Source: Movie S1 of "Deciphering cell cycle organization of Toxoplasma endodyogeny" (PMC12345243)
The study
The authors build fluorescent cell cycle indicator lines of the parasite Toxoplasma gondii (type I RH strain) and use them to work out how the cell cycle of the tachyzoite, its fast-dividing form, is organized. Tachyzoites grow inside a vacuole in human foreskin fibroblasts and divide by forming two daughters inside each mother.

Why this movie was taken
It is part of the live description of chromosome replication, and its caption is "Beginning of DNA replication". The parasites are the ToxoFUCCI-S line, whose replication factor TgPCNA1 carries two copies of NeonGreen (green). This nuclear protein can be spread thinly through the nucleus or gathered into bright aggregates, which the authors read as active replication forks. No drug treatment is mentioned. There is one panel, with white outlines (not explained, presumably one per parasite) and a printed label, "basal end". The related still images were taken every 30 s; the interval of this short movie is not stated, and there is no clock or scale bar.

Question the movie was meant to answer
Where in the nucleus does the replication signal lie, and how does its pattern change over time?

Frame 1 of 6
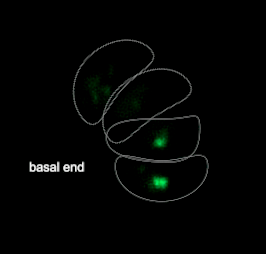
Four *Toxoplasma* tachyzoites lie together, probably sisters in one vacuole, with their basal ends apparently converging on the labelled side. Each has one haploid nucleus, which it copies before or while building two daughters inside itself. PCNA1 belongs to the ring-shaped clamp family that, in other eukaryotes, holds polymerase on DNA. Here its NeonGreen tag reports nuclear PCNA1: thinly spread when not concentrated, and gathered into bright aggregates where, in the authors' reading, forks are active. The movie asks where in the nucleus replication begins and how it spreads.

The parasites are not in the same state. The two whose outlines abut along their long sides, farthest along the fan, have already concentrated PCNA1: one holds a single bright focus with a dimmer haze beside it, the other a brighter, broader cluster, slightly notched but not split, plus a faint separate patch on its basal side. Of the other two, the one beside this pair shows a faint, even haze and the last a few weak patches, consistent with little or no fork assembly, though nuclei lying out of focus could look similar.

The clusters sit near mid-cell. In *T. gondii*, centromeres stay clustered at the nuclear periphery near the centrosome (PMC7343853), making that a plausible starting site, but neither centromeres, centrosome nor nuclear edge is marked here.

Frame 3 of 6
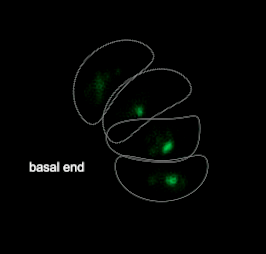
A third tachyzoite now gathers PCNA1 into an aggregate, the clearest sign here of replication beginning. The parasite next to the active pair held only a faint haze, and now has one compact focus at the haze's flank, its peak more than three times brighter. Forks are probably starting within one small region rather than throughout the nucleus. Its summed signal also rose by about 60%, so clamp may be arriving as well as regrouping, or a focus may be rotating into view. Frame 2 repeats frame 1 exactly, so this change took a single sampling step. The last parasite, at the other end of the fan, still has only weak, dispersed PCNA1. Tachyzoites sharing a vacuole usually divide in synchrony (PMC5477499), so this looks like a small stagger.

In the pair, each aggregate is compact. The inner parasite's weaker PCNA1 lies mainly on the basal side, but its outer neighbour has faint signal on both sides, and the third parasite shows no clear polarity. An apical start is therefore unproven. In *Plasmodium falciparum*, PCNA1 first accumulates beside the centriolar plaque and later moves to distal regions (PMC10470535), so a centromere-side start here is a reasonable guess.

The pair's aggregates lie about a tenth of a cell length farther apically; in the outer parasite the basal patch moved similarly, so nucleus or parasite probably shifted. The outer cluster is rounder and dimmer, through reorganization or focus change.

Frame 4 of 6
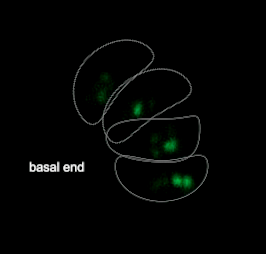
The replicating tachyzoites are probably rearranging their fork-bearing regions, or adding to them locally, rather than firing forks evenly across the nucleus. In the outer parasite of the active pair, PCNA1 now forms two clear, touching aggregates along the apical-basal axis, dipping by about a quarter between them, the more apical one lying where only weak haze was before. This is the first real split: its opening cluster was at most notched. The parasite's summed signal rose by about 40% from the previous frame, back to its opening level, so a second replication domain may have turned into view or newly loaded clamp. Two lobes do not by themselves mean the nucleus is dividing.

Its neighbour's aggregate has broadened and lost about a quarter of its peak while its summed signal held steady, so PCNA1 spread out rather than left. Meanwhile the weak PCNA1 on its basal side gathers into two faint patches. That would fit forks starting at further sites, though defocus could also broaden the aggregate.

The third parasite keeps its focus, now slightly larger, which supports real entry into replication over a passing focus change. Its weak signal is no longer mainly basal: a faint patch has appeared on the apical side, so it does not share the pair's arrangement. In the last parasite, PCNA1 is drawn into two weak clumps, without a bright, compact aggregate.

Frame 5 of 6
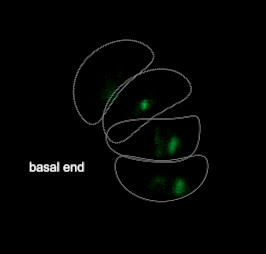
Replicating tachyzoites keep PCNA1 concentrated in one main region per nucleus, and that region changes shape rather than steadily growing. In the outermost parasite of the active pair, the two lobes have given way to one dimmer aggregate lying across the long axis, and its summed signal has fallen by about a quarter, as if one lobe left the imaged plane or unloaded its clamp. A mobile domain seen from changing angles or depths fits better than steadily extending fork regions.

Its neighbour's aggregate has narrowed into a bar across the cell, while the two faint basal patches now form a weak, parallel band. The summed signal again hardly changes, so this is mostly redistribution. The PCNA1-poor gap between bar and band could be the nucleolus or another region without active forks, but nothing here marks it.

In the third parasite the focus persists, more compact and farther apical, and its weak haze is now mainly basal, having been mainly apical one frame earlier. All three active nuclei share the same polarity at this moment, but a side that can flip in one step does little to support an apical, centromere-linked start. The last parasite's clumps have faded into weak haze that lies closer to its neighbour, so its patchiness was not lasting fork assembly.

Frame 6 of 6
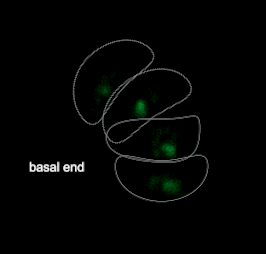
The tachyzoites that have begun replicating still hold PCNA1 mainly in one region per nucleus, but that region's position is not fixed. In the third parasite the aggregate has enlarged and elongated, and its summed signal is now more than twice the opening value, supporting sustained fork assembly. Its faint haze is again on the apical side, as two frames ago, while the abutting pair keeps most weak PCNA1 on the basal side. An apical, centromere-linked start therefore remains a guess.

In that pair, the inner parasite's bar has become a rounded aggregate toward its outer neighbour, with thin haze around a PCNA1-poor area. The outermost aggregate is broader, at its dimmest, and closer to its basal patch. Its neighbours' summed signals do not fall in the same way, so uniform bleaching is a poor explanation. Reorienting nuclei or fork regions, clamp unloading or a focus change could each expland these changes. The three aggregates moved basally, the outermost by about a tenth of its cell length and the other two by about half that, while the last parasite's signal moved mainly sideways, away from its neighbour. Part of this may be common movement, but the nuclei do not move as one.

The last parasite has slightly more concentrated PCNA1, but no bright, compact aggregate, so its entry into replication remains unproven.

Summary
*Toxoplasma* tachyzoites copy one haploid nucleus per cell cycle, and PCNA1, a clamp expected to hold polymerase on DNA, gathers where the authors read active forks. No time interval is given, and frame 2 repeats frame 1, so the movie holds five distinct time points.

At the start, two of four probable sisters, the abutting pair, already held bright PCNA1 aggregates, while the other two had only weak, dispersed signal. By frame 3, one step later, the parasite beside the pair had formed a compact focus with a peak more than three times brighter than its former haze, the clearest apparent onset of replication. It kept that focus through frame 6, when it was larger and elongated and the parasite's summed signal had more than doubled. The fourth parasite never formed a bright, compact aggregate.

In the pair, the main aggregate changed shape repeatedly. In the outermost parasite it was broad at first, compact in frame 3, clearly split in two only in frame 4, then single, and broad and dim by frame 6. The inner one lost about a third of its peak while its summed signal stayed near its opening level, so its PCNA1 mostly spread out. Fork rearrangement, nuclear rotation or focus change could contribute. Uniform bleaching cannot be the main cause, since one parasite's signal doubled while the outermost lost a third.

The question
The movie answers this partly. In three parasites PCNA1 lies mainly in one confined region, with weak signal elsewhere, rather than evenly through the nucleus. One parasite changes from dispersed signal to a focus; afterwards aggregates persist while moving, broadening or, once, splitting. In the companion movie of the end of replication, several aggregates per nucleus give way to even haze, parasite by parasite, so a single main aggregate looks like an early pattern.

The inner parasite of the pair keeps weak signal mainly basal to its aggregate from frame 3 on. The outermost does so less cleanly, with faint apical signal in frame 3, and the third parasite switches sides between frames 4, 5 and 6. No fixed apical position is established. A start beside the clustered centromeres stays plausible: *T. gondii* centromeres cluster near the centrosome (PMC7343853), the replication regulator ECR1 first appears in the centrocone in early S phase (PMC5565962), and *P. falciparum* PCNA1 first gathers beside the centriolar plaque (PMC10470535). Without a nuclear edge, centromere marker or depth information, exact nuclear location remains open, and the unchanging outlines cannot report parasite movement.

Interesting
1. Probable sisters enter replication slightly out of step: two are active at the start, one joins one step later, and one remains unproven. Tachyzoites in a vacuole normally divide in synchrony through cell-cell communication (PMC5477499), so S-phase entry may be coordinated only approximately. The companion movie shows a similar stagger at exit. Confidence is moderate, because focus could hide aggregates. Volumetric imaging of many vacuoles, with a nucleotide-incorporation pulse, would test it.

2. The outermost parasite's aggregate splits into two lobes for one frame, and its summed signal is about 40% higher then than in the single-aggregate frame before. A second replication domain may have passed through the imaged plane, or clamp may have loaded and unloaded quickly. Confidence is low. Fast three-dimensional imaging with centromere and nuclear-envelope markers could separate these.

3. A PCNA1-poor gap separates the main aggregate from a weaker basal patch or band, in the outermost parasite in every frame and in its neighbour in frames 4 and 5. It may be the nucleolus or chromatin without active forks, and the basal signal could be unbound clamp or later-replicating DNA. Confidence is moderate that the gap is real, and low for its identity. A nucleolar marker would test the gap; photobleaching recovery could test whether the basal PCNA1 is bound.

